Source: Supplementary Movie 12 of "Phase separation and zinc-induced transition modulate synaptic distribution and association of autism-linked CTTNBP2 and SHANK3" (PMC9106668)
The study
The authors express CTTNBP2, normal or carrying autism-linked mutations, in cultured cells and neurons, and test how the protein assembles, how mobile it is, and whether zinc affects it.

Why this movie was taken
It is one of a set of photobleaching (FRAP) recordings comparing normal and mutant protein. A living COS1 cell (monkey kidney line, with no CTTNBP2 of its own) expresses the D570Y mutant fused to GFP; green shows where this protein is. The paper calls the bright GFP-rich bodies in such cells condensates. No zinc or copper is listed for this movie. According to the methods, about 15 scans precede a brief 488 nm laser pulse on a small spot, followed by single-focal-plane imaging about every 0.86 s at 37 °C. Single panel; scale bar 10 µm. No clock is printed, and whether every acquired scan is included in the 200 frames is not stated.

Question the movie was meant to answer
How mobile is the D570Y mutant protein, judged from the GFP signal in the bleached region over time?

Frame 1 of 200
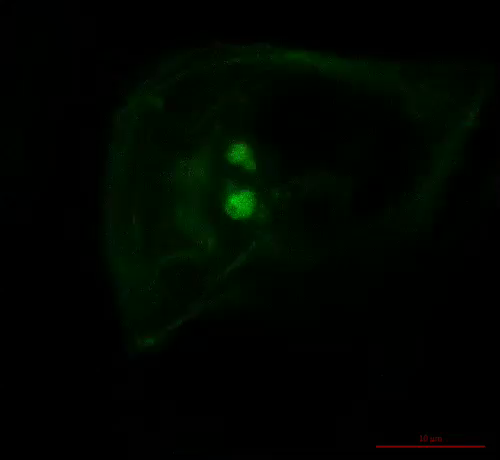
The system is a COS1 cell that has concentrated a foreign synaptic scaffold protein, GFP-tagged CTTNBP2 D570Y, into a few dense bodies. In neurons, normal CTTNBP2 is known to be enriched in dendritic spines, where it binds the actin regulator cortactin. The D570Y mutant still associates with itself, but it binds microtubules 2.5–4 times more than normal protein and forms filamentous bundles along dendrites [PMC7654188]. The protein pairs up through its coiled coil and has long disordered stretches; multivalent contacts of this kind probably hold the condensates together. Because COS1 cells make no CTTNBP2 of their own, assembly here does not require a synapse, though host proteins may take part.

The cell now holds two bright condensates, roughly 2.5 and 3 µm across, beside a large dark area that is probably the nucleus. The lower is nearly round and the upper has a tapered side, but shape alone cannot say whether they are liquid or gel-like. Much fainter GFP in the cytoplasm and along the cell margin suggests a dilute pool that could exchange with them.

Neither condensate shows an obvious bleached hole, so this is probably the pre-bleach state. The laser will darken GFP in a small spot without removing the protein. Recovery would then come mainly from unbleached molecules moving in, from the same condensate or from the cytoplasm. GFP can also switch back on by itself after a pulse [PMC4169462], so the first seconds need care.

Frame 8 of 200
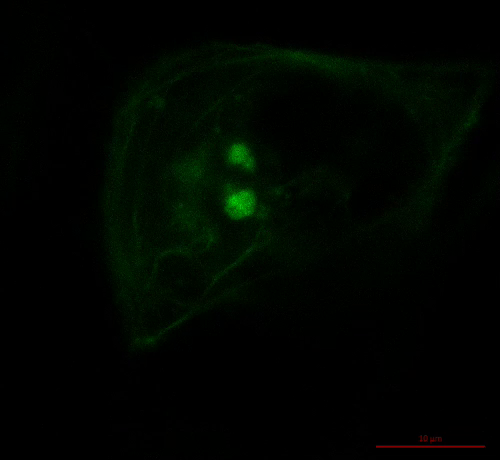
The two condensates hold steady, so the cell is probably still in its pre-bleach baseline: neither body has a laser-made hole, and neither shifts, grows or merges. The lower condensate is not uniform even now. Its centre is about one and a half times as bright as its outer part, as expected for a thick rounded body, and its brightest spot lies off-centre, toward the other condensate and the cytoplasmic haze. Full recovery would have to rebuild this bright centre, not just an even disc. The upper body looks like a larger body with a smaller lobe attached; a few seconds without rounding are too short to say whether the material is stiff.

The fainter GFP resolves into thin fibres along the cell margin and a curved strand in the cytoplasm. They sharpen because the video encoding improves over the first frames, not because protein is being recruited. Some protein outside the condensates is therefore probably attached to filaments rather than freely dilute. Because D570Y has a raised affinity for microtubules [PMC7654188], microtubule bundles are a good candidate, but CTTNBP2 also binds cortactin and no marker here tells the two apart. Protein held there may exchange with the condensates less readily than the diffuse pool.

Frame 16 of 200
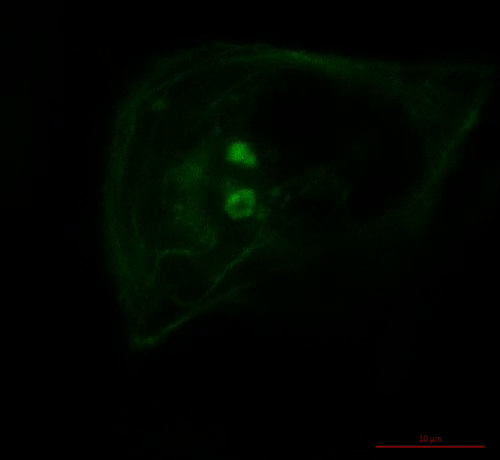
The laser pulse has now destroyed the GFP fluorescence in the middle of the lower condensate. Both bodies stay steady through frame 15, then a dim core about 1 µm wide appears within a brighter rim at frame 16. This confirms the earlier frames as the pre-bleach baseline and fits the roughly 15 scans in the methods. The mutant protein in the core is presumably still there, only dark.

The bleached spot keeps about 38% of its baseline signal. It sits about 0.4 µm off-centre, on the side away from the other condensate, so the bright spot on the near side is partly spared. The rim also dims by roughly 15%, and the whole section loses about a third of its signal. Scattered laser light or very fast exchange could each dim the rim.

The hole is still distinct at this first scan, so bleached and unbleached molecules have not fully mixed. A freely diffusing protein would typically cross 1 µm in well under a second, so the scaffold is probably slowed by binding to its neighbours. The upper condensate keeps its brightness and serves as an unbleached reference. Recovery cannot be judged yet.

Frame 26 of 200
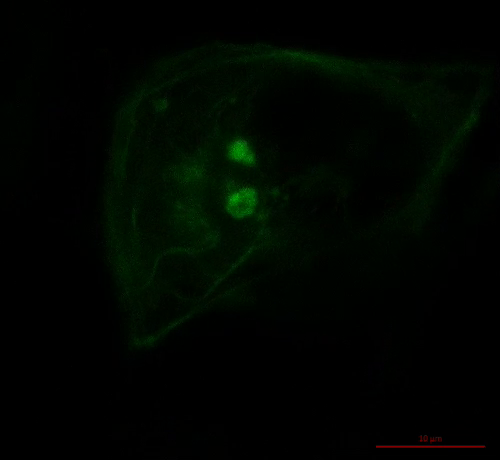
The bleached core is starting to refill, quickly at first and only in part, so at least some of the D570Y mutant exchanges. By about 9 seconds after the pulse, if every scan is shown, the core has regained roughly a sixth of what it lost. About half of that gain comes in the first 3 seconds, and a dim centre still stands out from the rim.

The rim brightens too, regaining about 40% of its own loss, and the total signal of the section rises. Simple mixing within the imaged plane would fill the core at the rim's expense and leave the total unchanged. Some signal must therefore arrive from elsewhere: from the cytoplasm, from less-bleached material above and below the plane, or from GFP molecules switching back on. Molecules creeping in from the rim by unbinding and rebinding may still contribute. The upper condensate keeps its total brightness, which argues against a general change in illumination.

A hole this small that outlasts several seconds supports the earlier idea of binding-slowed movement. Whether the remaining dimness reflects slow or immobile protein needs later frames.

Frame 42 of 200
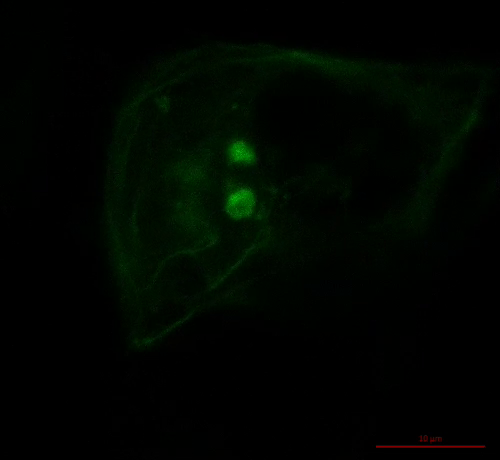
The D570Y mutant keeps refilling the bleached condensate. By about 22 seconds after the pulse, if every scan is shown, the dark core has become a shallow, off-centre dim patch. The bleached spot has regained about 30% of its lost signal, most of it by frame 34. The rim has regained roughly 70% of its smaller loss, so rim and core rise together rather than one feeding the other. The whole section has recovered about 40% of what it lost. Unbleached protein therefore probably enters across the surface or from outside the imaged plane, with internal mixing added on top; GFP that switches itself back on could explain part of the earliest rise. The video refreshes in steps, so timing is good only to a few seconds.

The upper condensate also changes: the notch beside its small lobe fills in, leaving a more compact dome. Its lobe may be relaxing into the main body, as fluid material would. However, the curved cytoplasmic strand and a small peripheral body also change appearance, so a slight focus or cell shift is possible. Its total brightness stays within a few percent of baseline, so it remains a fair reference for intensity, though not for steady focus.

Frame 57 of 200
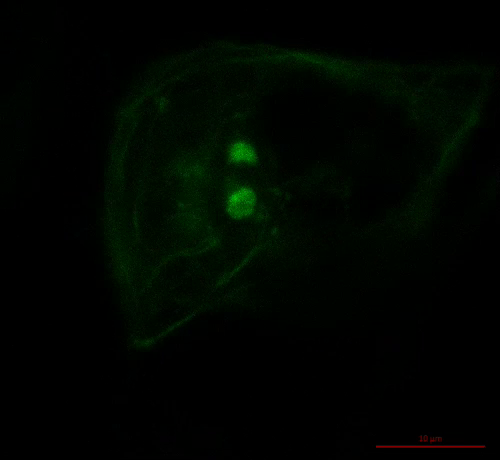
The D570Y mutant's refilling has slowed well short of completion. About 35 seconds after the pulse, if every scan is shown, the core has blended into the far rim except for a faint, uneven dim band. The bleached spot has regained only about 35% of its lost signal, little more than at frame 42. Before the pulse the centre was much brighter than the edge, so a flat profile here means that a large deficit remains, not that the protein has fully mixed. The near side is back to about baseline, while the bleached spot stays near 55%. Fast exchange therefore reaches only part of the protein; the rest is slow, held in place, or still occupied by bleached molecules.

The upper condensate becomes a broader dome with a flat or slightly hollow base. A free, relaxed droplet would be round, which weakens my idea that its lobe was simply relaxing; it may press against an unlabelled organelle, or the focal slice may have shifted. The curved strand's inner end loses its hooked extension, and a small spot stands out at the tip of the neighbouring straight strand from about frame 45. Both changes probably reflect cytoskeletal movement or focus.

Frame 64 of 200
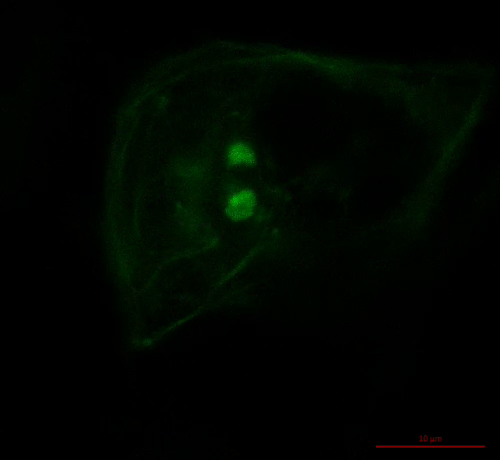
The D570Y mutant is barely recovering further. About 41 seconds after the pulse, if every scan is shown, the bleached spot has regained just under 40% of its loss, and the whole section just under half. The central dim band has merged into a broad imbalance, with the side facing the other condensate clearly brighter than the far side. The bright side is where the condensate was brightest before the pulse and where the laser did least damage. The far side is where the pulse was centred and remains about a fifth below baseline. This gradient is therefore mainly an unfilled deficit laid over an old feature. It has stayed for 40 seconds across less than 3 µm, so part of the scaffold moves very slowly.

The condensate's outline shows a shallow dent on one side, while the unbleached body keeps its dome and hollow base. Such shapes suggest contact with unlabelled structures or a shifting focal slice, so they do not show stiffness. Both bodies also move by roughly 0.1–0.2 µm in the same direction while the nearby strand ends hardly move, probably gentle cytoplasmic jostling. Measurement of the bleached region must follow that drift.

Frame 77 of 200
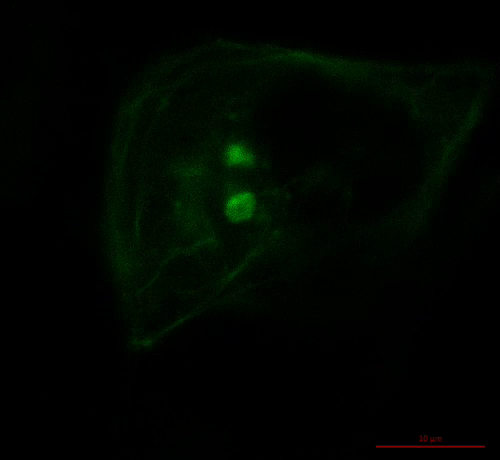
The D570Y mutant's recovery has paused. About 52 seconds after the pulse, if every scan is shown, no separate dark core remains, but the bleached spot holds at a little under 40% of its lost signal, unchanged since frame 64. The brighter edge facing the other condensate persists, as the earlier baseline would predict. The flat interior therefore hides a stable shortfall in the bleached half. The early, faster exchange has finished, and what remains exchanges slowly if at all.

The unbleached condensate changes shape. Its dome progressively loses the shoulder nearest the nucleus, its hollow base fills, and by frame 77 it is a softer-edged wedge, again with a main body and a dim low side lobe. A liquid lobe that had fused and rounded up would not be expected to reappear, so this further weakens my relaxation idea. The body is probably tilting or shifting in the focal slice; faint threads near the bleached condensate and cell margin becoming clearer fit that. Its area and total brightness stay close to baseline, so it still shows that imaging light is bleaching little.

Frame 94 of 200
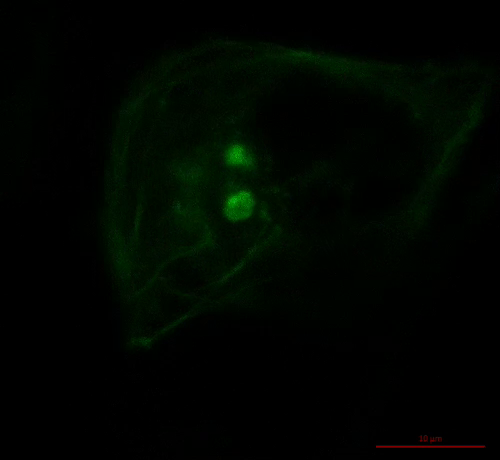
The D570Y mutant's exchange inside the bleached condensate has almost levelled off. About 67 seconds after the pulse, if every scan is shown, the bleached spot is still a little under 40% recovered, and the section's total is also flat since frame 64. The body keeps its brighter edge facing the other condensate and a dimmer, faintly mottled interior. That edge was the brightest part before the pulse, so its persistence needs no special explanation. The missing brightness in the centre does: a slowly exchanging fraction, or bleached molecules that keep their binding sites, would both leave it. Imaging light is an unlikely cause, because the unbleached condensate keeps its total brightness.

The filament-associated protein changes more. The curved strand's inner end gradually turns into a bend running up toward the cytoplasmic haze, while a small spot or short thread becomes distinct from about frame 88 between the bleached condensate and the other strand's tip. Cytoskeletal bundles are probably shifting or entering the slice; no transfer of protein to the condensate can be inferred. The unbleached condensate's side lobe stays dim while its main body stays bright, which again fits slow tilt or focus change.

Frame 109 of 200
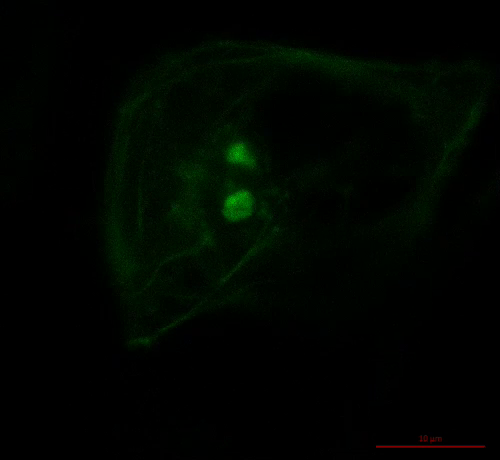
The D570Y mutant in the bleached condensate is nearly static. About 80 seconds after the pulse, if every scan is shown, the bleached spot stands at about 40% of its lost signal, at most a few percent above frame 94. The contrast between the edge facing the other condensate and the far half is unchanged, and the section's total does not rise. Any exchange still going on is slow, so the far half keeps its shortfall.

The unbleached condensate's side lobe becomes clear again, giving the body a wedge shape pointing toward the nucleus. Its earlier dimming was therefore not lasting loss of protein. Over the same scans, the peripheral fibre becomes thinner and sharper, while the thread beside the bleached condensate blurs. Mixed changes like these suggest slow movement of the cell or its cytoskeleton through the focal slice, rather than new recruitment of protein.

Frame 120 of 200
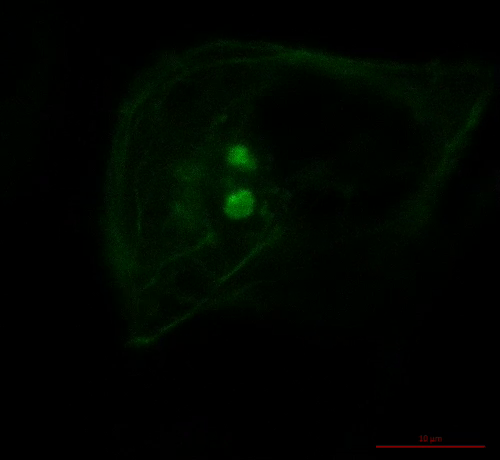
The D570Y mutant in the bleached condensate shows little further net exchange. About 89 seconds after the pulse, if every scan is shown, the bleached spot has regained just over 40% of its loss. The edge facing the other condensate is still brighter, because the far half has not caught up.

The two condensates have come closer: their centres are about 4.2 µm apart instead of 4.6 µm, but a gap of more than 1.5 µm remains and they do not fuse. They shift in opposite directions, which a drift of the whole cell would not cause. Small cytoplasmic or cytoskeletal movements are more likely; a tilt within the focal slice could also contribute.

Beyond the unbleached condensate, a faint spot appears around frame 112 and becomes a short, oblique rod by frame 120. It is probably a filament-associated cluster moving into the slice, though local assembly of the mutant cannot be excluded.

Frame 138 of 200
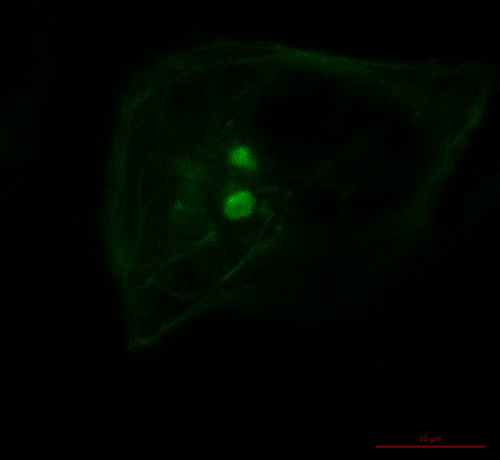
The D570Y mutant in the bleached spot has begun to gain signal again, slowly. About 105 seconds after the pulse, if every scan is shown, the spot has regained nearly half of its loss, up from about 40% at frame 109. The edge facing the other condensate stays brighter than the far half, though the difference is a little smaller. A slowly exchanging fraction would produce this second, drawn-out rise. A small focus change, bringing a thicker part of the body into the slice, could mimic it, because filaments elsewhere also change sharpness.

The short rod beyond the unbleached condensate shrinks to a small spot and shifts by nearly 1 µm toward the nuclear side, mostly by about frame 132. A growing assembly would not be expected to shrink this way, so I now favour a filament-associated cluster passing through the slice. Small spots also sharpen in the cytoplasmic haze and at the nearby strand's tip, and the thread beside the bleached condensate becomes clearer, probably through similar cytoskeletal or focus movement. The condensates remain separate.

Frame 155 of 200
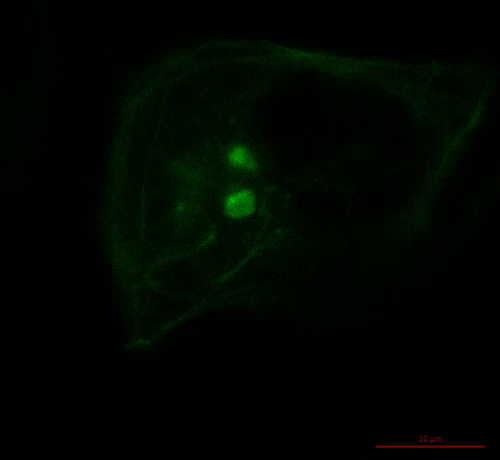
The D570Y mutant's slow gain pauses. About 120 seconds after the pulse, if every scan is shown, the bleached spot stays at nearly half of its lost signal, the same as at frame 138. The edge facing the other condensate, toward the cytoplasmic haze, remains the brightest part, as it was before the pulse, and the far half is still about 15% below baseline. The condensate's outline looks a little angular in single scans, but its roundness varies as much from one scan to the next, so no change of shape can be claimed.

The filament-associated protein looks more continuous: the curved strand sharpens along its length toward the cell margin, where it forks around a dark, rounded space. That space is probably an unlabelled vesicle or organelle with filaments bent around it. The small spot beyond the unbleached condensate fades and shifts by roughly 0.3 µm, again suggesting cytoskeletal or focal movement. The condensates stay separate.

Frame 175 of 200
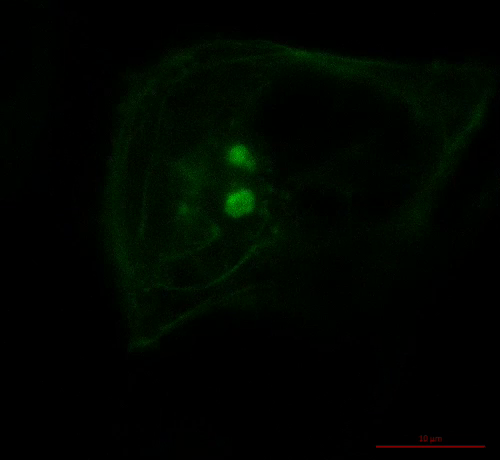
The D570Y mutant in the bleached spot gains a little more. About 137 seconds after the pulse, if every scan is shown, the spot has regained slightly over half of its loss, compared with nearly half at frame 155, and no core has returned. Recovery is therefore not at a true plateau: a small, slow gain continues long after the early phase ended. The unbleached condensate's total has not risen with it, which favours real exchange, although a different focal slice through the bleached body remains possible.

The surrounding filaments rearrange more clearly. The curved strand's inner tip shifts roughly 0.6 µm toward the bleached condensate as its outer part fades, while the neighbouring strand becomes one long arc by about frame 172, running under the dark rounded space. Bundles are probably bending or sliding through the slice, rather than gaining protein. The unbleached condensate keeps a round main body and a narrower side lobe, and the spot beyond it has almost gone.

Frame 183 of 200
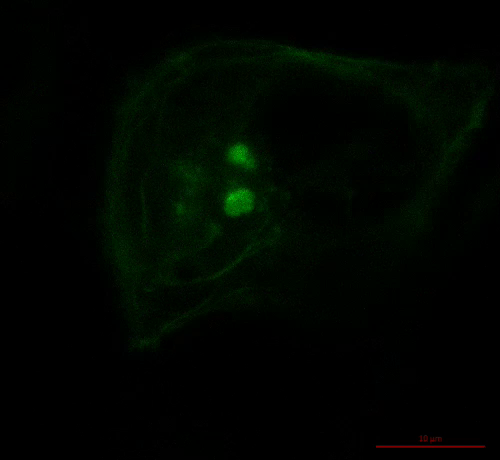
The D570Y mutant in the bleached condensate does not change over these few seconds. About 144 seconds after the pulse, if every scan is shown, the bleached spot remains slightly over half recovered, mottled and without a dark core, and the side facing the other condensate is still brighter. Imaging light is unlikely to be hiding further recovery, because the unbleached condensate keeps its total brightness. The outline varies between scans without a lasting trend.

The filament-associated protein keeps shifting. The curved strand's shaft fades until its inner tip stands out as a faint patch, while the long arc shifts roughly 0.5 µm toward the condensates and appears to fray near its inner end. The dark rounded space between the two strands narrows from roughly 2.5 to 2 µm as the arc closes on it. An unlabelled compartment may be shrinking, being squeezed or leaving the slice. The fibre near the cell margin becomes clearer, which argues against uniform fading.

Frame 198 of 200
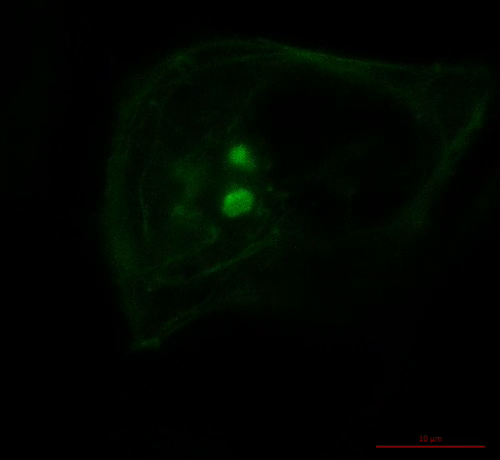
The D570Y mutant nears the end of the recording only partly recovered. About 157 seconds after the pulse, if every scan is shown, the bleached spot has regained about 55% of its loss, little changed since frame 183, and still carries about 70% of its baseline signal. The side facing the other condensate remains brighter. Overall, a fast phase of tens of seconds returned a little over a third of the lost signal, a pause followed, and the later rise was small and slow. A mobile fraction is clear; the rest is slow or held, probably by repeated binding.

The neighbouring arc straightens into a nearly linear strand, mostly by about frame 191, and the dark rounded space beside it almost disappears. A bundle under tension closing over a shrinking compartment would do this, as would different parts entering the slice. The curved strand's faint shaft is again traceable to its tip, so its loss at frame 183 was not lasting detachment of protein. A small spot becomes distinct on the nuclear side of the bleached condensate, while the unbleached body's side lobe dims again, both fitting continued cytoskeletal or focal movement.

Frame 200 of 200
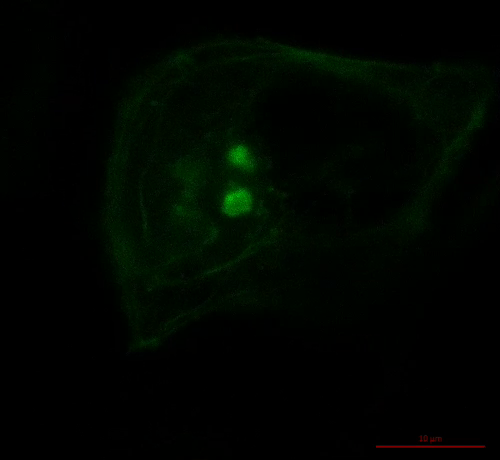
The D570Y mutant ends the recording with partial recovery: the bleached spot has regained about 55% of its lost signal, and the whole section somewhat more than half, about 158 seconds after the pulse if every scan is shown. These last two scans, under 2 seconds, add no measurable recovery.

The condensate's outline looks squarer in the final scan, but scans just before it vary as much, so this is noise rather than a shape change. Faint haze shows on its side facing the other condensate. The two centres are now about 4.0 µm apart, the closest of the recording, yet the gap stays open and the bodies have not fused. The unbleached body's side lobe is slightly clearer, again fitting small focal or cell movement.

The movie therefore supports a mutant with a mobile part and a large slow part inside the condensate. Core and rim recovered together and the total rose, so internal mixing in the plane was not the only source. One cell cannot show whether the mutation changed mobility.

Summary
The COS1 cell concentrates D570Y CTTNBP2 in two condensates of about 2.5 and 3 µm, beside the probable nucleus. Fainter protein lies in a cytoplasmic haze and along filaments. D570Y is known to keep self-association and to bind microtubules 2.5–4 times more than normal protein [PMC7654188]; many weak contacts probably hold the condensates together while letting molecules release and rebind.

The baseline is steady through frame 15. At frame 16 the laser leaves a spot about 1 µm wide in the lower condensate at 38% of baseline. If every scan is shown, the spot regains about 16% of its loss by 9 s (frame 26), 31% by 22 s (frame 42) and just under 40% by 41 s (frame 64). It then pauses until about frame 109 and climbs slowly to about 55% by 158 s. The rim brightens with the core, and the section's total rises. The visible hole is gone by frame 77, but the centre was once 1.5 times brighter than the edge, so even shading hides a lasting shortfall. The bright edge toward the other condensate existed before the pulse.

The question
The movie answers for this one cell. D570Y is partly mobile: about half of the early gain comes within roughly 10 s, and about 55% of the lost signal is back at the end. Imaging bleaching is small, because the unbleached condensate keeps its total brightness within a few percent. Refilling over seconds to minutes is far slower than free diffusion across 1 µm, which points to movement slowed by binding.

Measured the same way, two of the study's recordings of normal protein end at about 42% and 52%, and one of D570Y with zinc at about 23%, its hole still visible. This cell therefore lies close to normal protein without zinc, but single cells cannot test a difference. The late rise may partly reflect focus, and GFP switching back on [PMC4169462] may add to the first seconds.

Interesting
First, the rim and the section's total recover along with the core. When molecules mix mainly inside a condensate, the unbleached part is expected to dip [PMC9758202]; here the near side rises. Supply across the surface or from outside the imaged plane is likely, though the near side was itself partly bleached. Bleaching exactly half of a condensate, bleaching a whole one, and repeating in fixed cells to measure GFP switching would separate these.

Second, D570Y lies along thin filaments that bend and shift (frames 42, 94, 155, 198), and a dark rounded space between two of them closes by frame 198. The mutant's microtubule affinity makes microtubule bundles plausible. The pattern is certain, its identity is not. Co-imaging microtubule, actin and vesicle markers, depolymerising each filament, and bleaching a strand would test this.

Third, the two condensates approach from about 4.6 to 4.0 µm between centres after frame 109, yet keep a gap of more than 1.5 µm and do not fuse. Filaments or membrane may hold them apart, or they may never have touched. The approach is measured, the cause is a guess. Fast z-stacks with organelle labels, and pushing the bodies together with optical tweezers, would test fusion.

